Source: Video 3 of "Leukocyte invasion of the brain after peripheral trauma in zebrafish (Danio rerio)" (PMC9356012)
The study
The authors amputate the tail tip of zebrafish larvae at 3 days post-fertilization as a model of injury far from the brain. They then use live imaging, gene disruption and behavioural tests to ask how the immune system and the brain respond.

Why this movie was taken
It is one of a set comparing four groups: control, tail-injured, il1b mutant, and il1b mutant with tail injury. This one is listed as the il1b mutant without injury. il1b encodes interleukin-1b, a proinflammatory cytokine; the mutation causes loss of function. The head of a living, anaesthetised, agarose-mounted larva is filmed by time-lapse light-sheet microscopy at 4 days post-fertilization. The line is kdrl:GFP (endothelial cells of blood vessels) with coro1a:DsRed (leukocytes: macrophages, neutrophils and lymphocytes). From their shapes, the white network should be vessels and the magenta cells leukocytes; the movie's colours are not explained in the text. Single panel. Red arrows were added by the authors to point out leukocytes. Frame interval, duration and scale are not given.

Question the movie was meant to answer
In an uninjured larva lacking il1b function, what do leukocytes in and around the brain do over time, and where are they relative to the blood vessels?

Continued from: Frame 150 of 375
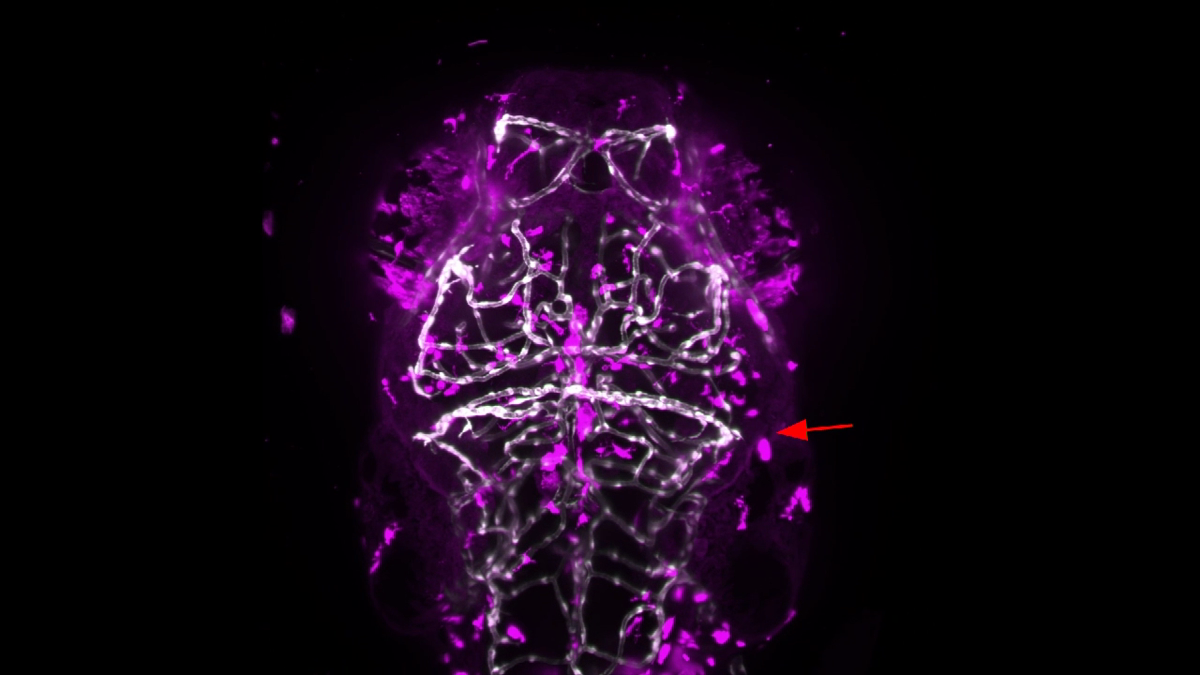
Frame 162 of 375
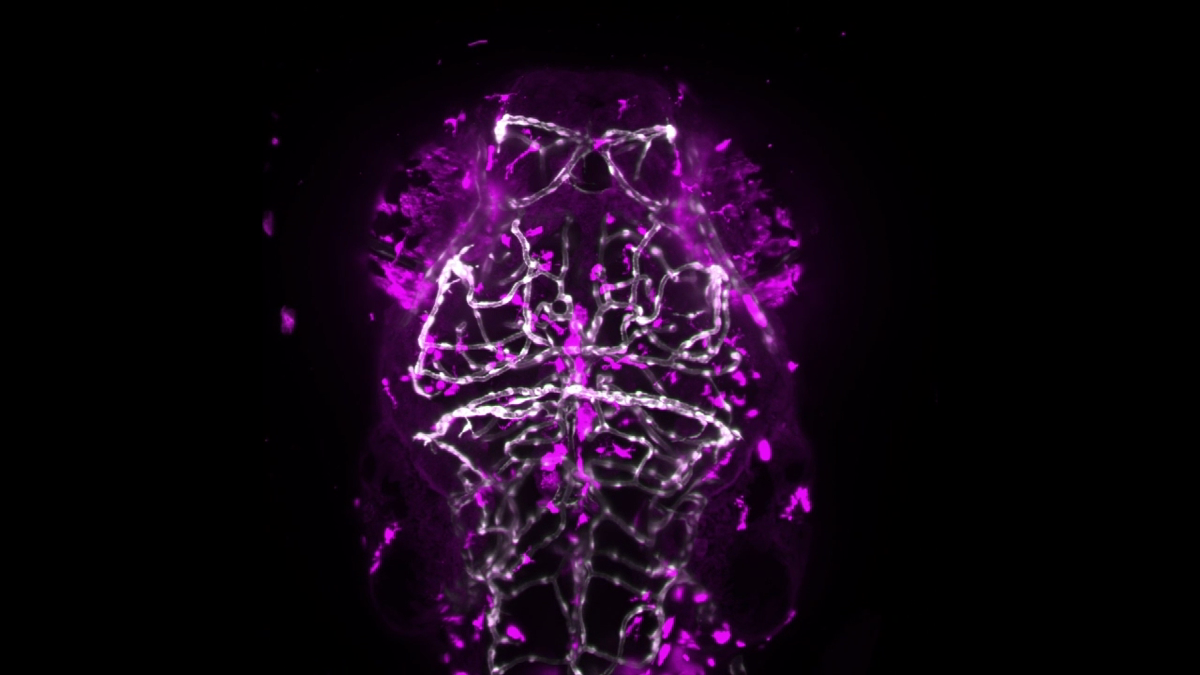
Two leukocytes on the arrowed side are now crawling. The one overlapping the lateral vessel behind the eye shifts its body slightly further forward and stretches its front toward the eye early in the interval, then holds. The move is far less than a cell length, so this is not free transport in flowing blood; the cell is more probably adherent, on the inner or outer endothelial surface, though the overlap still cannot say which. The recently elongated leukocyte near the eye becomes pointed at one end and moves in that direction by about half its length, so its elongation was the start of migration rather than a change of shape alone. It lies away from any clear vessel and is probably a macrophage or neutrophil moving through tissue around the eye.

The previously arrowed cell stays a plump oval beside the lateral end of the transverse vein without re-extending or advancing, so its rounding has lasted beyond one step. The midline group and endothelial network hold. Without il1b, leukocytes can polarise and move outside the brain, with no visible gathering in it.

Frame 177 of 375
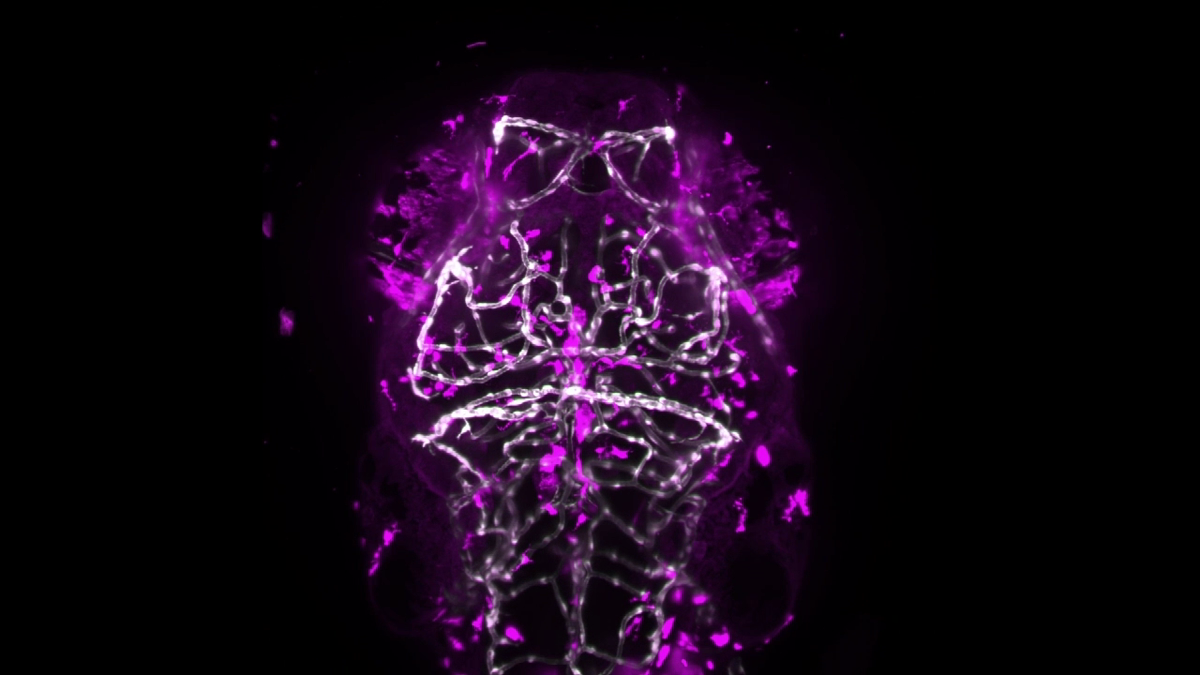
Both leukocytes on the arrowed side keep migrating. The one overlapping the lateral vessel behind the eye advances toward the eye, its trailing end now following its front, so the whole body has moved by about half its length while the vessel stays put. This strengthens the case for slow crawling by an adherent cell, probably by actin-driven extension in front and actomyosin contraction behind, but it could still be on either side of the endothelium. The leukocyte near the same eye travels on by most of a cell length, then shortens from a pointed form to a compact, slightly curved one, as a motile cell does when it stops and loses its leading edge.

The previously arrowed cell remains a plump oval and shifts slightly rearward as a whole, with no leading process. Behind the main transverse tectal vessel, the ring-tipped leukocyte thins its body into separate arms. The main midline and tectal groups keep their places, and the endothelial network is unchanged. In this larva, loss of il1b therefore does not prevent local leukocyte movement, and no gathering in the brain accompanies it.

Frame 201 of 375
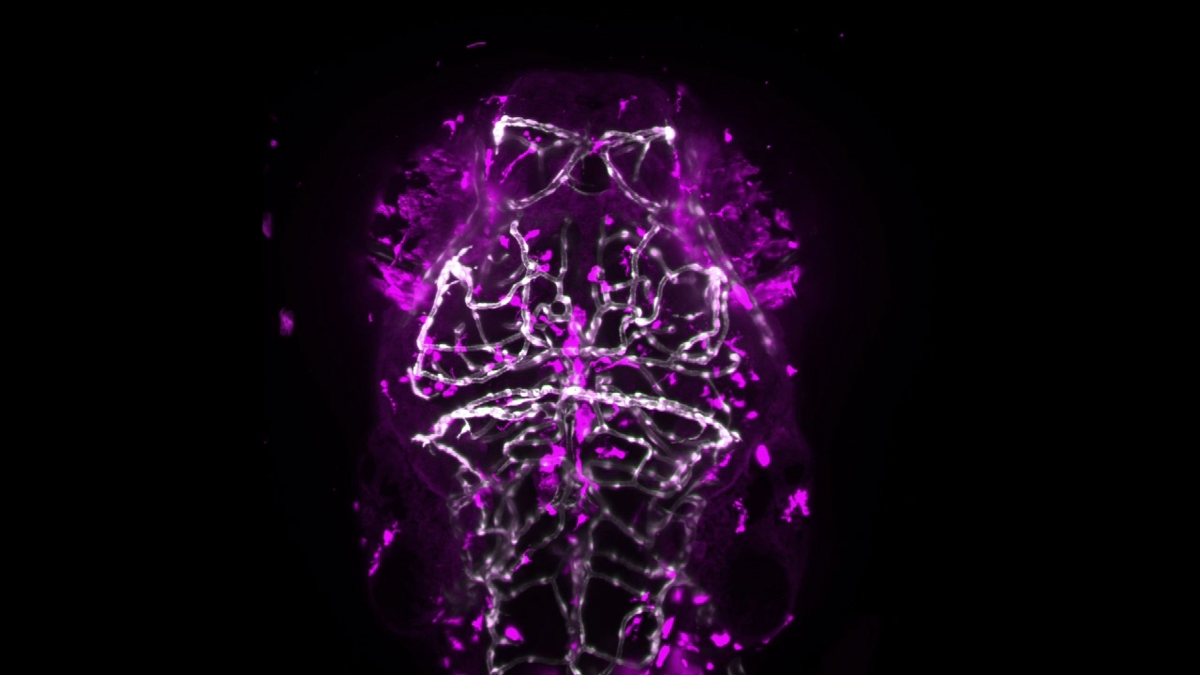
The leukocyte overlapping the lateral vessel behind the eye continues slowly toward the eye, its body moving by a fraction of a cell length while the nearby vessels stay nearly fixed. Its direction has now persisted through several updates, which supports adherent crawling guided along the vessel over random shape fluctuation, though the side of the endothelium remains unresolved.

Among the forebrain vessels, the branched leukocyte remodels at both ends. Its forward fork becomes two thin stalks tipped with small rounded ends, while its rear process lengthens and splits near its tip. This looks like a macrophage or microglial cell probing its surroundings, perhaps by actin-driven process extension. Near the opposite eye, the leukocyte that has been creeping forward since the start is now well over a cell length from where it began. The leukocyte near the eye on the arrowed side becomes narrow and irregular and makes little further progress.

The previously arrowed cell remains a plump oval, and the main midline and tectal groups hold. Without il1b, local surveying and slow crawling coexist with a mostly stationary population and no visible gathering in the brain.

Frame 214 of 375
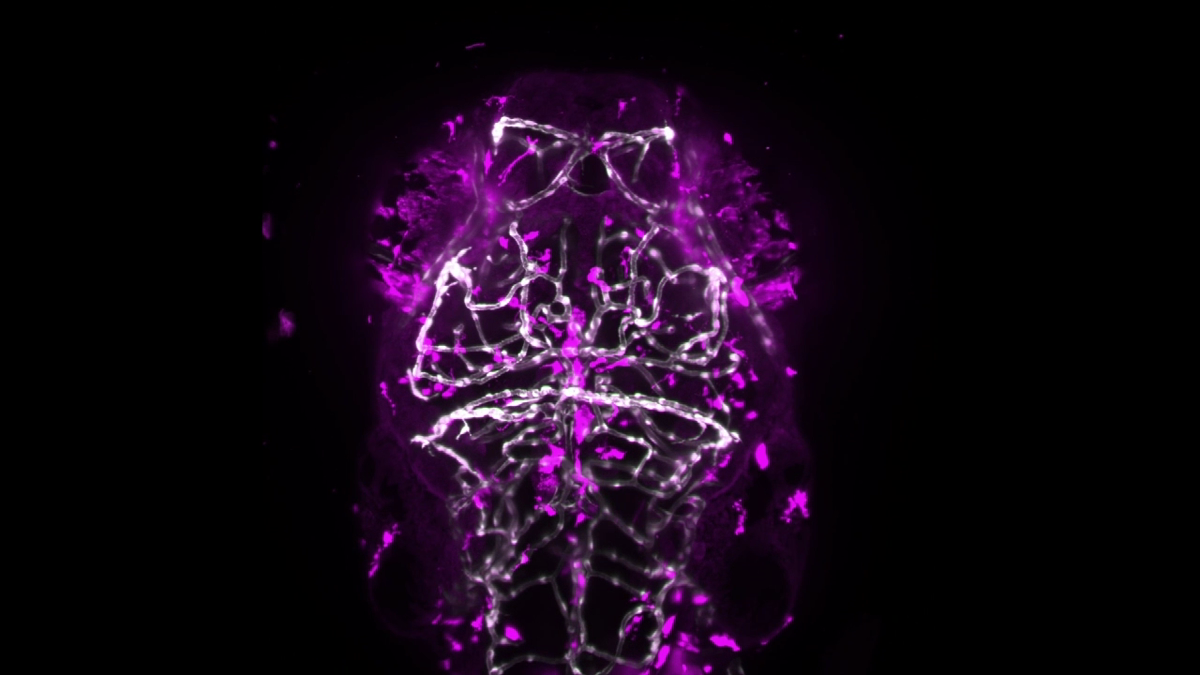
Leukocytes pass through the hindbrain in a brief burst. Three rounded cells appear together, one beside a vessel near the midline and two along the lateral vessel on the previously arrowed side, with another beside the opposite hindbrain and a signal on a vessel at the front of the tectum; all are gone at the next update, when a different signal overlaps the midline hindbrain vessel. Their overlap with kdrl:GFP vessels and abrupt loss suggest blood-borne leukocytes briefly slowed or lodged in the lumen, although cells passing over the brain surface would look similar. No path into the tissue is visible.

At the first of these time points, the previously arrowed cell is joined by a rounded body on its inner side and a rod and faint streak behind it, then returns to an oval. So much added signal, gone in one step, suggests other leukocytes passing against it more than protrusions of its own.

The branched forebrain leukocyte draws its forward stalks back into a short fork, consistent with reversible probing, and the cell along the vessel behind the eye moves a little further forward. The main tectal and midline groups hold. Without il1b, transient visits leave no visible build-up in the brain.

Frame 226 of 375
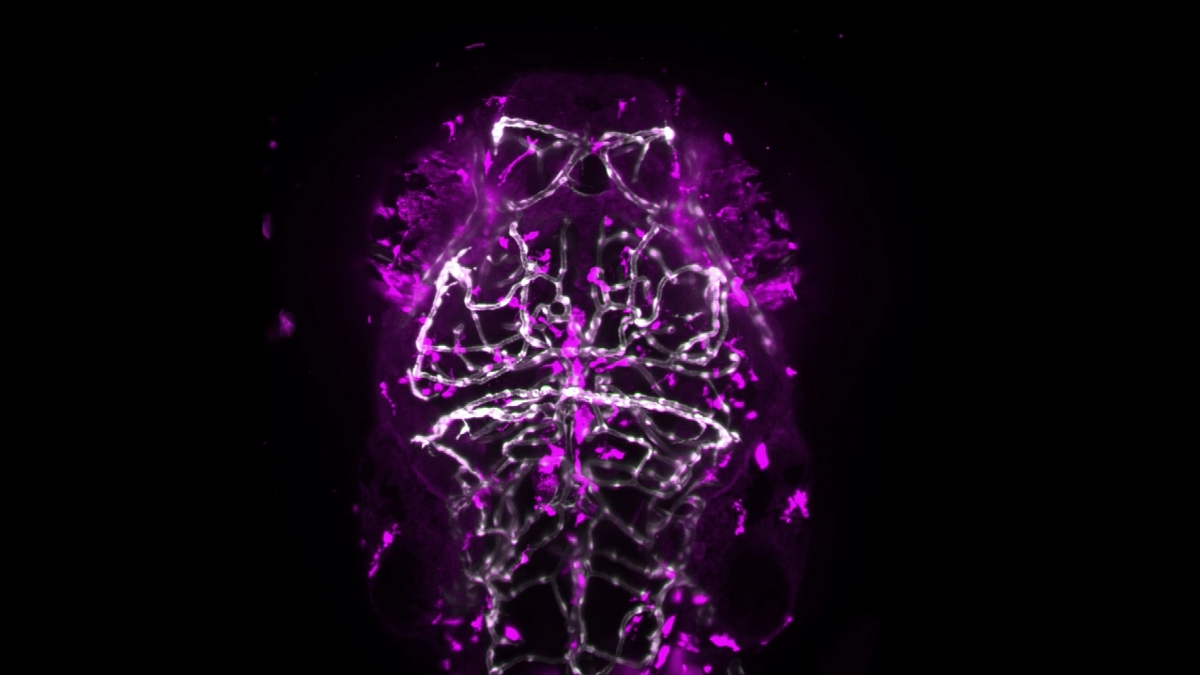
The leukocytes and endothelial network show no detectable change over this interval. The branched forebrain cell keeps its short fork and long rear process, the leukocyte overlapping the lateral vessel behind the eye stays at the same point along it, and the previously arrowed cell remains a plump oval beside the end of the transverse vein. The signal over the midline hindbrain vessel also stays. The midline and tectal groups keep their finest contours, so this is the same time point still on screen rather than a pause in crawling or probing.

The fork therefore cannot yet be called a stable shape, nor the vessel-associated cell arrested. The three rounded hindbrain cells were seen at one time point only, and with the frame interval unknown their stay could have been seconds or many minutes. The hindbrain vessels where they appeared remain clear of them, but this adds no independent evidence about leukocyte traffic without il1b.

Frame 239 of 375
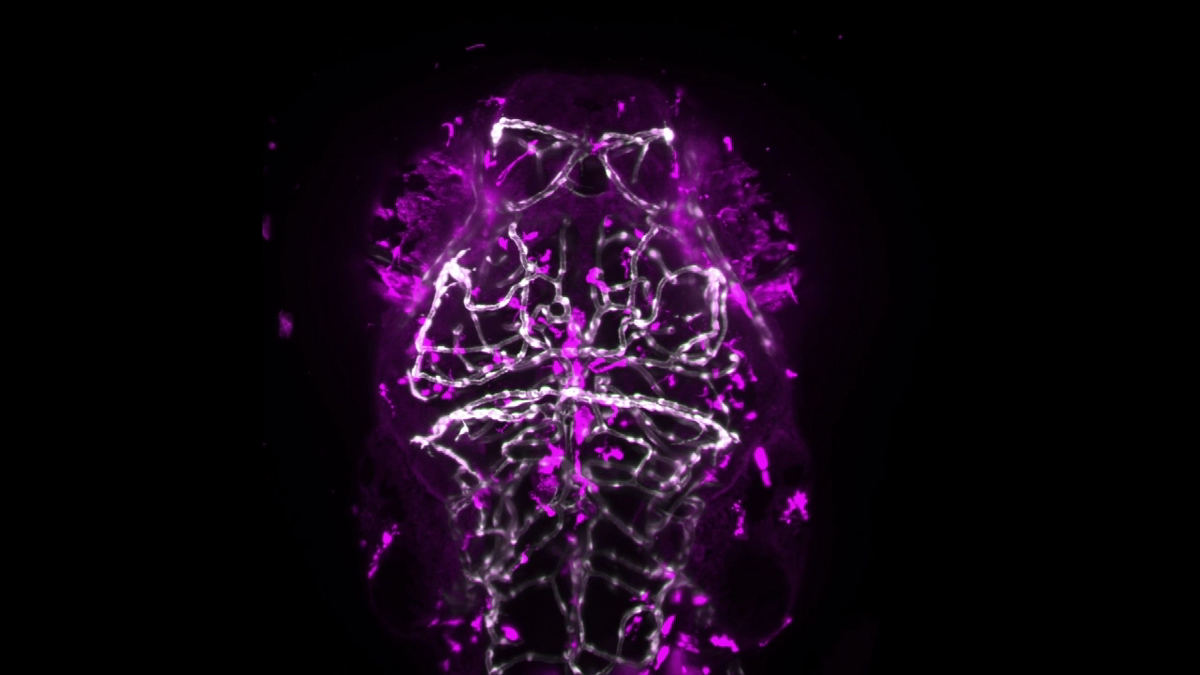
The previously arrowed leukocyte again shares its spot with extra leukocyte signal. First a rounded lobe sits against its inner side with a faint streak behind; at the next update the lobe is gone and a narrow rod lies directly behind the cell, set off by a thin constriction. The oval itself keeps its size and place beside the lateral end of the transverse vein. A small leukocyte slipping past it fits best, because the oval loses nothing to the added piece, but a protrusion pushed out by the cell itself remains possible.

Earlier in the interval, leukocyte signal overlapping the midline hindbrain vessel mostly disappears, consistent with a cell leaving in the bloodstream, although no path is traced. The leukocyte along the vessel behind the eye stops advancing and stretches rearward, away from the eye; it may be reversing or simply spreading. Beside the opposite eye, the creeping leukocyte flattens and moves on by more than half a cell length. Near the hindbrain midline, a leukocyte begins to extend a thin process forward beside a rounded, granular signal. The forebrain cell shortens its fork but keeps its long process, and the main tectal and midline groups hold. Without il1b, reshaping remains local, with no visible gathering in the brain.

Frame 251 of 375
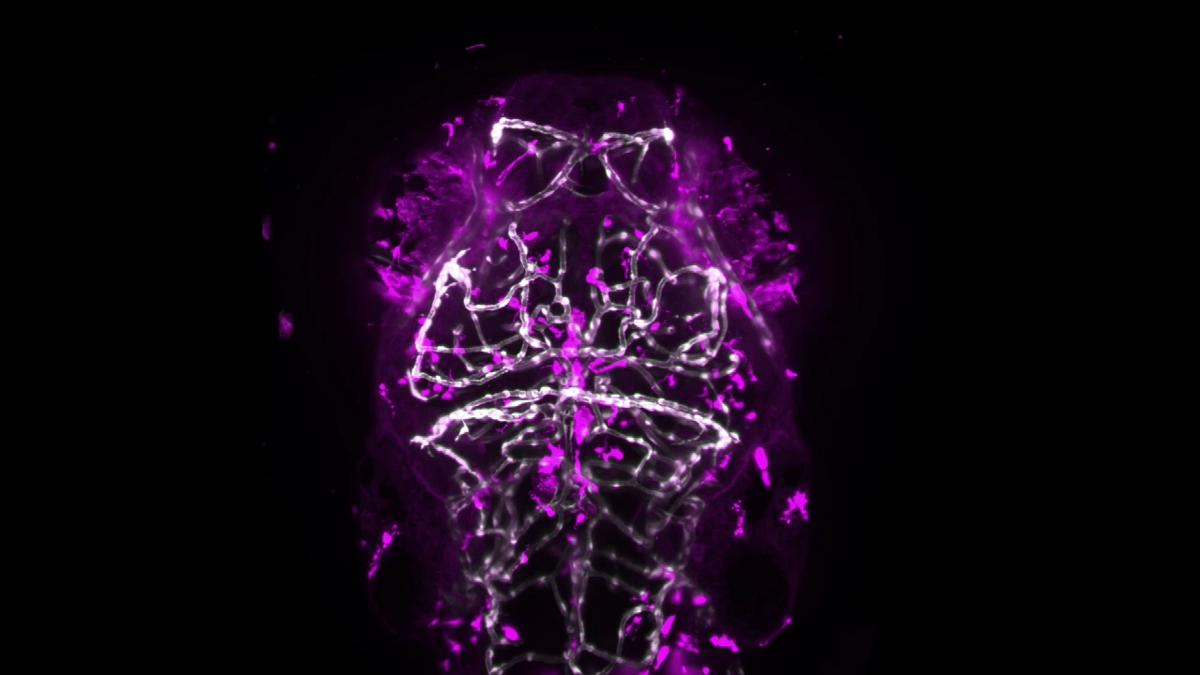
The leukocytes and the endothelial network show no detectable change over this interval. The previously arrowed cell remains an oval with the narrow rod just behind it, beside the lateral end of the transverse vein. The leukocyte along the vessel behind the eye keeps its rearward stretch, and the forebrain cell keeps its short fork and long process. Even the finest tectal and midline contours match, so this is the same time point still on screen, not a pause in motility.

The oval and rod therefore still rest on one biological time point, and one cell extending a protrusion or two cells touching both remain open. If the rod later separates and moves off, a second cell would be certain; if it is drawn back in, a protrusion would be more likely. The interval adds nothing about leukocyte behaviour without il1b.

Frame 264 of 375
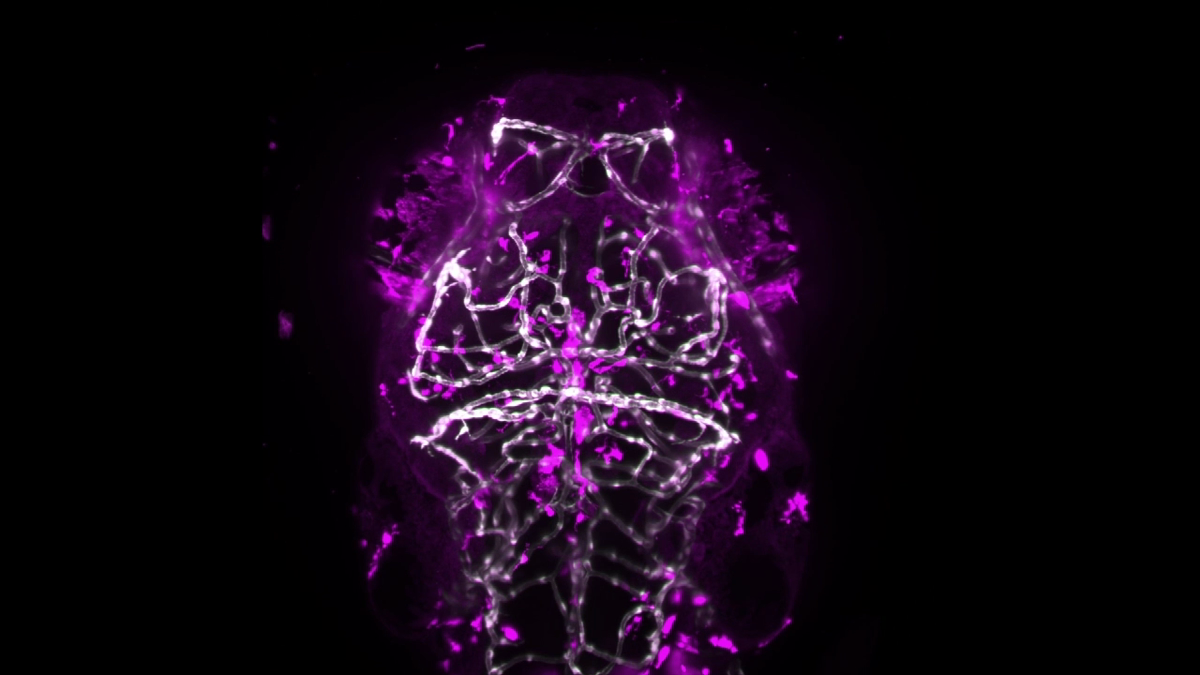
The previously arrowed leukocyte is a lone plump oval again: in one step the narrow rod behind it vanishes, while the oval keeps its place beside the lateral end of the transverse vein and does not gain what the rod loses. A second leukocyte that has moved on, perhaps in flow, explains this more simply than a protrusion drawn back, although neither is seen in motion.

In the same step, the leukocyte along the vessel behind the eye withdraws its rearward extension and becomes compact, then shifts slightly rearward at the next update. Beside the opposite eye, the creeping leukocyte moves forward by almost a cell length and rounds up. On that side too, a leukocyte becomes evident along the outer face of the lateral tectal vessel as signal at the vessel's inner corner shrinks; one cell may be working its way round or under the vessel, or two cells may be changing independently.

The hindbrain leukocyte extends its thin process further forward. The branched forebrain leukocyte reduces its fork to short stubs but keeps its long process. Brief leukocyte signals come and go near the transverse vein. Other tectal and midline leukocytes stay mostly in place, so without il1b, slow crawling and probing continue with no visible gathering in the brain.

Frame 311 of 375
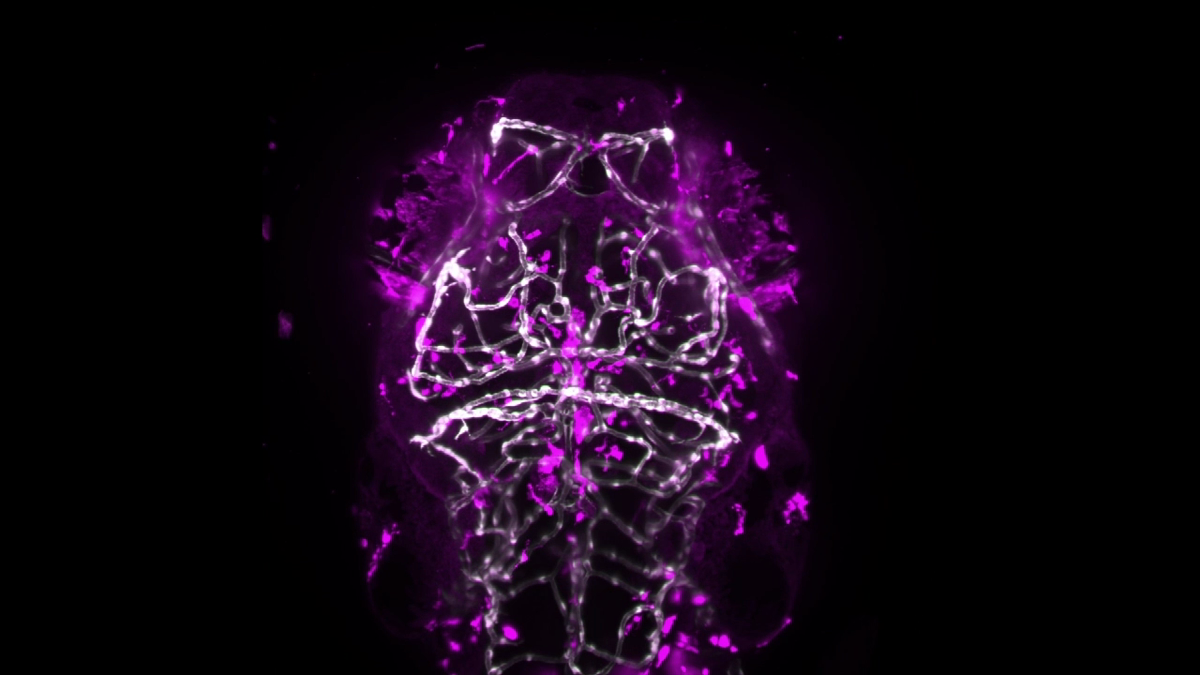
The leukocyte along the vessel behind the eye now crawls rearward: after an initial hold, its body stretches and shifts away from the eye over successive updates, while the vessel beside it stays fixed. Having come forward along the same vessel, it has reversed, which fits slow, bidirectional crawling by an adherent cell, on an unresolved side of the endothelium.

On the side away from the arrow, the leukocyte on the outer face of the lateral tectal vessel spreads forward along it and merges in outline with a small neighbour. Just behind the main transverse tectal vessel, leukocyte arms that had formed a loop near the midline draw apart into shorter, irregular pieces. The hindbrain leukocyte now holds a long process that curves beside the granular rounded signal, perhaps inspecting or handling it. The forebrain cell withdraws its last forward stubs, leaving a rounded body on the vessel and its long rear process, another cycle of reversible probing. The previously arrowed cell flattens along one side but stays beside the end of the transverse vein, remodelling its cortex or tilting slightly rather than migrating.

The main midline and tectal groups and the endothelial network hold. Without il1b, crawling and process remodelling remain individual, with no visible gathering in the brain.

